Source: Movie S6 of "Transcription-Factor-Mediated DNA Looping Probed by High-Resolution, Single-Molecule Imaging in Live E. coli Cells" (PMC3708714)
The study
The authors label two sites 2.3 kb apart on the E. coli chromosome with differently coloured fluorescent proteins and measure their separation in live cells, to study DNA looping between the phage lambda operators OR and OL by the repressor CI.

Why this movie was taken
It is a typical, long example from strain λOL3−, whose OL3 mutation prevents CI binding at that one operator site. TetR-EYFP binds three tetO sites beside OR; LacI-mCherry binds three lacO sites beside OL. Not every site is labelled in every cell. Top left: TetR-EYFP. Top right: LacI-mCherry. Bottom, twice as large: overlay of EYFP (green) and mCherry (magenta), background-subtracted and bandpass filtered, on an inverted brightfield image; white means overlap. Live cells on an agarose gel pad at about 25°C. Twelve consecutive 100 ms frames at real speed (10 per second), looped 5 times, so the sequence restarts. The scale bar in the overlay is 2 µm.

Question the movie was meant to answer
Where are the EYFP and mCherry spots in each cell, and how does their relative position behave over about one second?

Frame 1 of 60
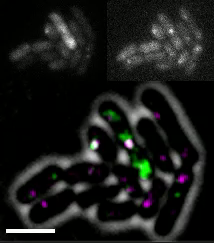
In this microcolony of about a dozen *E. coli*, each chromosome carries OR and OL 2.3 kb apart, the two sites where lambda CI binds. In lambda, CI dimers on OR and OL are known to join into an octamer that loops out the intervening DNA, and a further CI tetramer between OR3 and OL3 stabilises the loop. Here the OL3 mutation removes that second bridge, so any loop must probably rely on the octamer alone. TetR-EYFP beside OR and LacI-mCherry beside OL act as position tags, and the experiment asks how closely the two sites stay together as the DNA jiggles.

Two cells now show both labels at nearly the same place: a short cell with its pair near one side, and the neighbouring long cell near its middle. In each, OR and OL lie within roughly the optical resolution, which fits a loop but also compact, unlooped DNA. Most other cells show only isolated, mostly LacI-mCherry spots, probably from incomplete occupancy of the few sites or immature fluorophores. Unbound repressor fills the cytoplasm as haze. The long cell holds far more TetR-EYFP than its neighbours, so its broad patches, including the strongest near one pole, may be free protein rather than labelled OR.

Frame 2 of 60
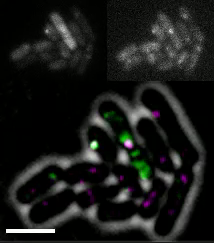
OR and OL stay together in both double-labelled cells over these 100 ms. In the short cell, the TetR-EYFP and LacI-mCherry spots were slightly offset and now lie almost on top of each other, while in the long cell the LacI-mCherry spot keeps its place at the edge of a TetR-EYFP patch. Staying put is what chromosome-bound repressors should do, since bacterial loci are known to jiggle only tens of nanometres in this time, held by the crowded, elastic nucleoid. The short cell's closer overlap could be thermal motion of the intervening DNA or localisation error, so it is not evidence that a loop closed.

In the long cell, the strong patch near one pole loses about a quarter of its TetR-EYFP while the rest of the cell barely changes. Free repressor dispersing would explain this, but so would a few bound TetR going dark, so the patch cannot yet be assigned to either. Several LacI-mCherry spots elsewhere dim in place, as bound repressor losing fluorescence could, while some fainter ones appear or shift and are probably noise or free protein.

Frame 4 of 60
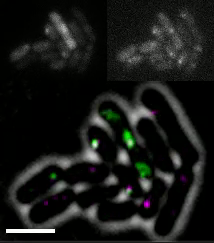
OR and OL remain neighbours in both double-labelled cells over another 200 ms, with their relative position shifting only slightly. In the short cell the labels still overlap, but a fringe of LacI-mCherry now shows on the side facing the cell interior. In the long cell the LacI-mCherry spot dims yet holds its place, while the mid-cell TetR-EYFP gathers into a tighter, brighter focus reaching over it. That focus probably includes labelled OR on top of free repressor. A 2.3 kb stretch probably changes shape within one 100 ms exposure, so each spot is a time average, and such small shifts cannot tell looped from unlooped DNA.

Some single-colour spots also persist, such as TetR-EYFP in the leftmost cell and LacI-mCherry at the lower right edge of the colony. They are probably bound repressors on chromosomes with only one site visible, so not all the isolated spots are noise. A faint third pair appears in a cell below the long one, but needs confirmation.

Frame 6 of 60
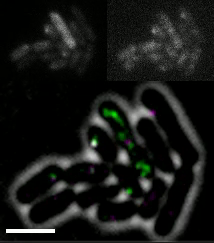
OR and OL stay together in the short cell, but the long cell's pair nearly vanishes. In the short cell TetR-EYFP drops by about a third and stays low for both exposures, while LacI-mCherry barely changes, so a few labels at OR have probably gone dark without the locus moving. The LacI-mCherry fringe has gone, and TetR-EYFP now extends slightly beyond the shared spot. Such a shifting offset, under 0.1 µm, is expected from two DNA sites tethered 2.3 kb apart, plus localisation error. In the long cell the two labels still overlap after 100 ms, then both weaken, leaving faint LacI-mCherry between dim TetR-EYFP patches. A locus moving out of focus could dim both labels, as could blinking, bleaching or unbinding of the few fluorophores at each site. The dimming therefore does not show OR and OL separating.

Below the long cell, TetR-EYFP persists while its LacI-mCherry partner fades, so labelled OR is now more credible there than the full pair. In the leftmost cell, faint LacI-mCherry appears beside the persistent TetR-EYFP, a possible new pair. The lower-right LacI-mCherry spot dims almost in place beside a second, fainter speck about 0.3 µm away that was already present earlier, so bleaching or blinking of a stationary bound label explains it as well as unbinding.

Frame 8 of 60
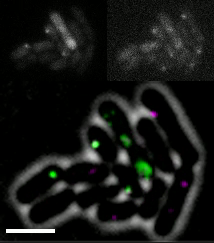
OR and OL stay within optical resolution in the short cell. TetR-EYFP first sits slightly off the LacI-mCherry spot, by less than 0.1 µm, then 100 ms later the two collapse into one round focus. An offset that opens and closes this fast fits a jiggling 2.3 kb tether plus localisation error, so it does not mark a loop forming or breaking.

In the long cell, TetR-EYFP regathers at mid-cell with faint LacI-mCherry inside it, supporting the view that the earlier dimming was not separation. The patch at one pole breaks into specks while the one near the other end becomes rounder at its earlier place. In a cell this rich in TetR-EYFP, photon-counting noise alone makes patches change shape from one exposure to the next, so most of this reshaping need not be repressor moving.

The pair below the long cell regains LacI-mCherry overlap, making it more credible. The leftmost cell's TetR-EYFP sharpens at a constant place, probably bound at OR, but its LacI-mCherry partner has gone, weakening that possible pair. In the rightmost cells, a LacI-mCherry focus absent 200 ms ago holds its place for two frames, probably a labelled OL returning to focus or fluorescence.

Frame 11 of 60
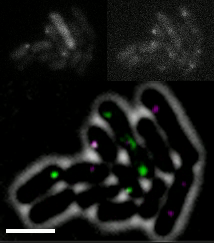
OR and OL stay together in the short cell while their labels change in strength. TetR-EYFP and LacI-mCherry are nearly balanced at first, then TetR-EYFP falls by about 40% within 100 ms and stays low for two exposures, so LacI-mCherry dominates, all at nearly the same spot. Because LacI-mCherry stays bright, the locus probably has not left focus. The TetR-EYFP loss is more likely blinking, bleaching or unbinding among the few molecules at *tetO*, so it says nothing about looping.

In the long cell, mid-cell TetR-EYFP briefly brightens into one compact focus beside faint LacI-mCherry, then thins out, while the strongest polar patch scatters before condensing into one focus. Much of this reshaping could be counting noise in so bright a cell, and with so much free repressor neither focus can be assigned confidently to OR from one exposure.

The pair below the long cell overlaps, then TetR-EYFP nearly drops out while LacI-mCherry stays, and TetR-EYFP returns in place, suggesting a flickering label on a persistent locus. The leftmost cell's TetR-EYFP remains steady, strengthening its assignment to bound OR. In the upper rightmost cell, LacI-mCherry dims, then appears about 0.2 µm away, too far for typical locus jiggling in 100 ms. Localisation error or a different molecule is likelier.

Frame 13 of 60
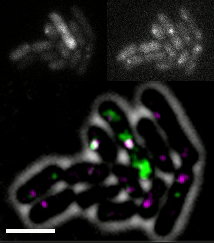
OR and OL in the short cell finish the roughly 1.2 s recording still together, and the sequence then restarts, so the sudden brightening is the first moment again and not a cellular response. In the last new frame TetR-EYFP has partly recovered and outshines LacI-mCherry at the same spot. This corrects my last note: bleaching or lasting unbinding alone cannot explain the earlier TetR-EYFP loss, leaving blinking, rapid exchange or noise.

Start and end can now be compared directly. The short cell's pair has barely moved, as expected for a locus confined by the nucleoid. LacI-mCherry haze, however, has fallen by roughly a third to two thirds in every cell, and TetR-EYFP haze by about a third, and many spots have faded with them. Such colony-wide loss points to photobleaching. The long cell's mid-cell LacI-mCherry no longer stands out after filtering, but a weak excess remains at its place in the unfiltered signal, so OL there has probably lost label without moving. The leftmost TetR-EYFP spot is instead stronger near the end, so flicker matters too. Neither pair shows a resolved separation that would reveal loop opening.

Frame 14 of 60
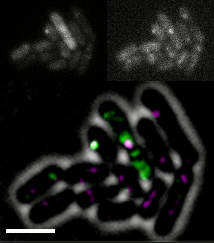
This is the second moment of the recording replayed, so OR and OL repeat a step already described rather than doing something new. In the short cell, LacI-mCherry loses its fringe toward the cell interior and TetR-EYFP now surrounds it almost concentrically, while the long cell's mid-cell LacI-mCherry stays put.

Knowing that LacI-mCherry ends dimmer, this step reads differently. Its cytoplasmic haze already falls by about a tenth across the colony within 100 ms, and several spots weaken with it. Photobleaching probably contributes from the first exposure, so many of the fading spots could be bound repressor losing fluorescence.

The long cell's polar TetR-EYFP also becomes easier to read. It starts as a compact focus in the unfiltered signal, then fades while the cell body stays bright. Mobile LacI is known to wander over the nucleoid at about 0.4 µm²/s [PMC5390046], or some 0.4 µm in one exposure. If mobile TetR behaves similarly, it would form a smear rather than a sharp point, so the focus may include bound TetR that blinked, bleached or left focus.

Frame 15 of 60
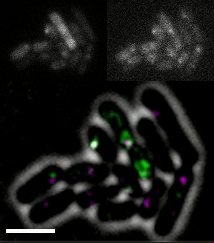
OR and OL remain neighbours in this replay of the recording's third moment, an exposure I had only summarised before. In the short cell their shared focus holds while TetR-EYFP grows a faint tail along the cell toward the nearer pole. In the long cell LacI-mCherry dims in place as the TetR-EYFP patch spreads around it. Neither pair separates, and a tail this faint could be unbound repressor or noise rather than OR moving.

The leftmost cell deserves a second look. LacI-mCherry sits beside its steady TetR-EYFP focus, about 0.2–0.3 µm away centre to centre. That is within reach of 2.3 kb of DNA, roughly 0.8 µm if fully stretched, but wide for a stretch that averages about 0.2 µm in solution and substantially less inside a cell [PMC3708705]. This could be an unusually open OR–OL pair. LacI-mCherry also appeared there later in the recording, so I dismissed the pair too firmly, but a label this intermittent cannot establish an unlooped state. Below the long cell, TetR-EYFP now strengthens against LacI-mCherry, placing that tentative pair slightly earlier than I noted.

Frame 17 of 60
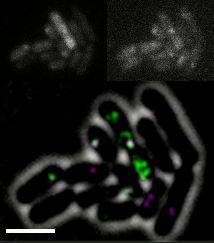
OR and OL stay paired as moments four and five replay, and the long cell gives its clearest view of the pair. Its mid-cell TetR-EYFP first merges into one elongated patch, then divides into a compact focus on the LacI-mCherry spot and a separate arc toward the nearer pole. The focus is probably bound repressor at OR, and the arc free TetR or noise. In the short cell, TetR-EYFP fades while LacI-mCherry keeps its fringe facing the interior, with no resolved separation.

The pair below the long cell reverses its offset within 100 ms and then reverses back, each time by about 0.1 µm. That fits a jiggling tether measured with few photons, not a loop opening and closing. In the leftmost cell, LacI-mCherry nearly vanishes, then returns faintly, almost touching TetR-EYFP, so the wider gap I noted was not sustained.

In the rightmost lower cell, one LacI-mCherry spot disappears while another strengthens over 1 µm away, where faint signal already existed, so these are separate molecules rather than one moving OL.

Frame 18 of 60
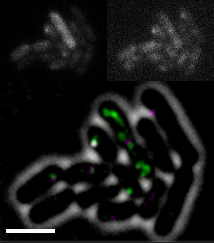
OR and OL stay together in the short cell as moment six replays, while the long cell's pair goes dim. The short cell's LacI-mCherry moves under the brightest TetR-EYFP and loses its fringe toward the interior, a shift small enough for tether jiggling or localisation error. In the long cell, both labels weaken within 100 ms to faint spots about 0.2 µm apart, too noisy to call an opening loop. I earlier suggested the locus left focus, but the short cell stays sharp, ruling out general drift, and one locus moving that far in depth so fast is unlikely. Coincident blinking, bleaching or unbinding of a few repressors is more plausible.

The leftmost cell's LacI-mCherry is on the same side of TetR-EYFP for the third time in four moments, now about 0.1 µm away and partly overlapping. I was too ready to treat this pair as weakened; it is probably a real, intermittently lit OR–OL pair.

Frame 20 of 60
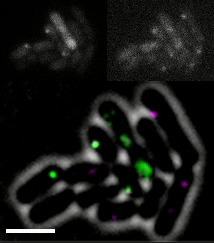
OR and OL stay within optical resolution in the short cell as moments seven and eight replay, first slightly offset and then merged into one round focus, with no loop change resolved. The long cell's mid-cell labels also reunite: TetR-EYFP regathers around faint LacI-mCherry, which supports flickering labels over separation.

The long cell's other TetR-EYFP patch, near its pole, is also a distinct brightening in the unfiltered signal, with faint LacI-mCherry first at its edge and then within it. This may be a second OR–OL locus on a replicated chromosome. However, the leftmost cell's TetR-EYFP focus, where LacI-mCherry is otherwise dark, carries a similarly faint trace in the LacI-mCherry channel, so EYFP bleed-through could mimic the overlap.

In the lower rightmost cell, two LacI-mCherry spots shine together about 1.2–1.4 µm apart and nearly hold their places, so they are probably two OL copies. In the leftmost cell TetR-EYFP sharpens while LacI-mCherry stays dark beside it, leaving that pair's spacing unmeasurable here.

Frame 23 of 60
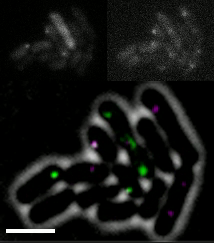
OR and OL stay within optical resolution in the short cell as moments nine to eleven replay, with TetR-EYFP fading against steadier LacI-mCherry at one site. That is flicker in a few fluorophores, not a change in the tether.

A further pair may be emerging in the cell beside the leftmost one: its LacI-mCherry holds its place throughout, and for one moment TetR-EYFP lights up faintly on it. A mostly dark OR label would explain this, but one exposure cannot confirm it.

In the lower rightmost cell, the two LacI-mCherry spots change independently while nearly keeping their places, one brightening then fading as the other strengthens. This supports two separate OL copies.

In the long cell, the TetR-EYFP patch near the pole condenses again close to its earlier position, favouring some bound repressor. Its faint LacI-mCherry drops out, however, so my suggestion of a second OR–OL pair there is weaker. At mid-cell, LacI-mCherry sits beside, then within, then beside TetR-EYFP, too faintly to reveal loop opening.

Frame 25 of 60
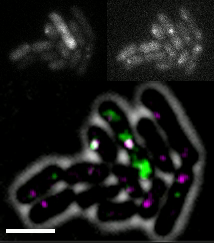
OR and OL in the short cell end the recording still within optical resolution, and the jump in brightness that follows is moment one again, not a cellular response. In the last 100 ms its signal switches from mostly LacI-mCherry to mostly TetR-EYFP at one place, so the few fluorophores flicker while the locus holds still. The long cell's mid-cell LacI-mCherry is too faint to pass the filter at the end, although a weak unfiltered excess persists at its place, leaving that OR–OL distance unmeasurable.

The lower rightmost cell offers a new candidate: faint TetR-EYFP appears in the last moment within about 0.15 µm of the speck seen in the first, and both stand above the cell's haze in the unfiltered signal, so it may be a mostly dark labelled OR. Its nearest LacI-mCherry lies roughly 0.5 to 0.7 µm away, close to the fully stretched length of 2.3 kb, so the two probably mark different chromosome copies, or one is noise, rather than an open loop.

Beside the leftmost cell, LacI-mCherry persists without TetR-EYFP, so the pair I suggested there remains unconfirmed.

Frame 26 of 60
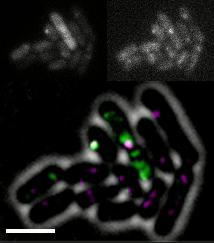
OR and OL remain within optical resolution in the short cell as moment two replays, so nothing new happens to that pair. Its LacI-mCherry fringe toward the interior withdraws into the TetR-EYFP focus, a shift of under 0.1 µm, within reach of tether jiggling or localisation error.

Bound and free LacI-mCherry are easier to tell apart in this step. As cytoplasmic haze falls across the colony, the long cell's mid-cell spot loses about a quarter of its signal but keeps its place and stays far above the haze, and the spot near the far end of the upper rightmost cell strengthens almost in place. Both are probably LacI held at OL, because freely diffusing repressor would not stay in one spot for 200 ms.

The lower rightmost cell's TetR-EYFP speck, which I proposed as a mostly dark OR, almost disappears after filtering but is as strong as before in the unfiltered signal. Two exposures at one place make labelled OR more plausible, though still close to the noise.

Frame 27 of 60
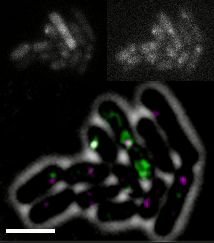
OR and OL remain unresolved from each other in the short cell as moment three replays. The long cell's mid-cell LacI-mCherry dims but stays at the edge of TetR-EYFP, so its label weakens without the sites visibly separating.

The lower rightmost cell strengthens its case. Its TetR-EYFP speck reappears after filtering within about 0.1 µm of its earlier place, and in the unfiltered signal it has now been present for three exposures in a row. A labelled OR is therefore plausible. The LacI-mCherry focus about 0.6 µm away sharpens nearly in place while the colony's haze keeps falling, as expected for LacI held at OL. That gap again probably spans different chromosome copies, because 2.3 kb of DNA would have to be almost fully stretched to bridge it.

By contrast, the LacI-mCherry speck in the cell between the long cell and the upper rightmost cell vanishes within 100 ms, leaving noise, blinking or brief binding all possible.

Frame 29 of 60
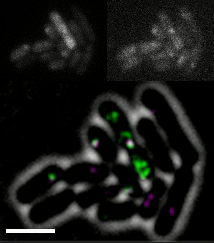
OR and OL stay within optical resolution in the short cell as moments four and five replay. TetR-EYFP dims at a fixed place while LacI-mCherry persists on its interior-facing side, so the balance of fluorophores changes more than the spacing of the sites. The long cell's mid-cell pair also stays overlapped while the surrounding TetR-EYFP reshapes, as expected for bound repressor amid free protein.

The cell at the lower right edge of the colony repeats its step in more detail. Its main LacI-mCherry spot brightens and then dims almost in place, while a second speck about 0.3 µm away, seen earlier in the recording, strengthens beside it. The main spot is therefore probably LacI held at OL; its neighbour could be a sister OL after replication, free repressor or noise.

In the lower rightmost cell, the TetR-EYFP speck is missing from both new exposures, after three in a row with signal. A few bound labels going dark, unbinding or noise could all explain this, so labelled OR there stays possible but unproven.

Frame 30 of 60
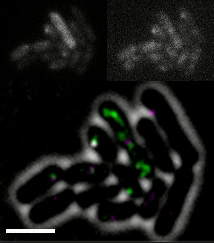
OR and OL stay within optical resolution in the short cell as moment six replays. LacI-mCherry loses its interior-facing fringe and merges into the TetR-EYFP focus, leaving a short TetR-EYFP tail toward the nearer pole. The long cell's mid-cell labels weaken together and look about 0.2 µm apart. With several dim TetR-EYFP patches nearby, I cannot tell which one is OR, so this is no evidence of a loop opening.

Beside the leftmost cell, faint TetR-EYFP lights up on the LacI-mCherry spot. Since this also happened once later in the recording, leaving that pair unconfirmed was too cautious: it may be a real OR–OL pair whose OR label is mostly dark, though the signal is near the noise.

The lower rightmost cell's LacI-mCherry focus almost disappears after filtering within 100 ms, while the upper rightmost cell's strengthens in place. Unfiltered, both changes are small and within counting noise, so neither establishes binding or unbinding at OL on top of the colony-wide bleaching.

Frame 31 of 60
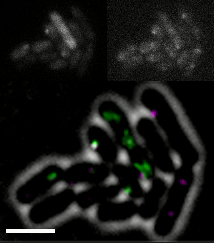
OR and OL stay within optical resolution in the short cell as moment seven replays. TetR-EYFP draws in its tail and now sits about 0.1 µm to one side of LacI-mCherry, a shift that tether jiggling or localisation error can explain. In the long cell, the apparent 0.2 µm gap closes within 100 ms as TetR-EYFP regathers around faint LacI-mCherry. That again suggests a few flickering labels amid free repressor, not a loop opening and closing.

Beside the leftmost cell, LacI-mCherry keeps its place with a trace of TetR-EYFP touching it for a second consecutive exposure, so a mostly dark OR label there becomes more credible, though still near the noise.

In the lower rightmost cell, the weakened LacI-mCherry focus brightens in place, and another about 1.4 µm away, dark for several exposures, lights up again close to where it was seen before. That return near the same place favours blinking or exchange at an OL that itself stayed put, and the spacing fits two chromosome copies. The neighbouring lower-right cell's spot fades further, by bleaching, blinking or unbinding.

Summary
In lambda, CI dimers on OR and OL join into an octamer that loops out the DNA between them, and a tetramer across OR3 and OL3 stabilises the loop. This strain lacks CI binding at OL3, so any loop lacks that second bridge. TetR-EYFP and LacI-mCherry mark the two sites.

The recording lasts 1.2 s; frames 13 onward replay it. In the short cell, OR and OL stay together throughout, at nearly fixed places, with offsets of about 0.01–0.08 µm (median 0.03 µm, error about 0.02–0.03 µm). The long cell's mid-cell pair overlaps or touches until 0.4 s. Both labels weaken at 0.5 s, with an uncertain gap of about 0.2 µm, then TetR-EYFP regathers around faint LacI-mCherry from 0.6 s. By 1.1 s that LacI-mCherry survives only as a weak unfiltered excess at its place. Across the colony, LacI-mCherry haze falls by a third to two thirds and TetR-EYFP haze by about a third, probably through bleaching. Much of the reshaping of TetR-EYFP patches in the bright long cell is no more than photon-counting noise would produce.

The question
The movie answers this partly. The short cell shows the clearest pair, beside its envelope: OR and OL are slightly offset at 0 s (frame 1), merged at 0.1 s (frame 26), offset at 0.4 s (frame 17) and 0.6 s (frame 31), and overlapping at 1.0 s (frame 11). The long cell has a mid-cell pair, clearest in frame 17. The cell below it has a fainter pair, with both labels above background in most exposures and offsets up to about 0.1 µm. The leftmost cell has a probable but intermittent pair, once about 0.2–0.3 µm apart (frame 15). Many other spots are single-labelled.

OR and OL therefore stay within roughly optical resolution while their offset fluctuates. Looping cannot be read out: tether motion, localisation error and flicker explain these shifts. The companion movies agree. Clear pairs in strain λΔOL, which from its name should lack the OL operators, lie a median of about 0.05–0.06 µm apart, and one in λWT about 0.05 µm. Single pairs therefore do not separate looped from unlooped DNA. Distances pooled from many cells, with and without CI, are needed.

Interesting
1. The long cell holds two to seven times more TetR-EYFP than its neighbours, but its LacI-mCherry lies within their range. This is certain as a signal difference; noisy or plasmid-copy-dependent expression is a guess. Tracking both labels through lineages and measuring plasmid copy number would test it.

2. The lower rightmost cell shows two LacI-mCherry spots 1.2–1.4 µm apart (frames 11 and 31), each nearly in place, probably OL copies on replicated DNA. I am moderately sure; two adjoining cells could mislead. A nucleoid stain, a membrane stain and an origin marker would help.

3. Labels dim and recover at one place. TetR-EYFP in the short cell falls by a third to 40% at 0.4–0.5 s, recovers by 0.6 s, falls again at 0.9–1.0 s and partly recovers at 1.1 s, while LacI-mCherry there stays comparatively steady. One LacI-mCherry spot in the lower rightmost cell is dark at 0.3–0.4 s and back by 0.6 s. This could be repressor exchange on the operators or fluorophore blinking, which single EYFP molecules are known to show [PMC4571581]. I am fairly sure of the flicker, not its cause. Varying laser power should change blinking but not exchange; adding anhydrotetracycline or IPTG would show which spots need operator binding.

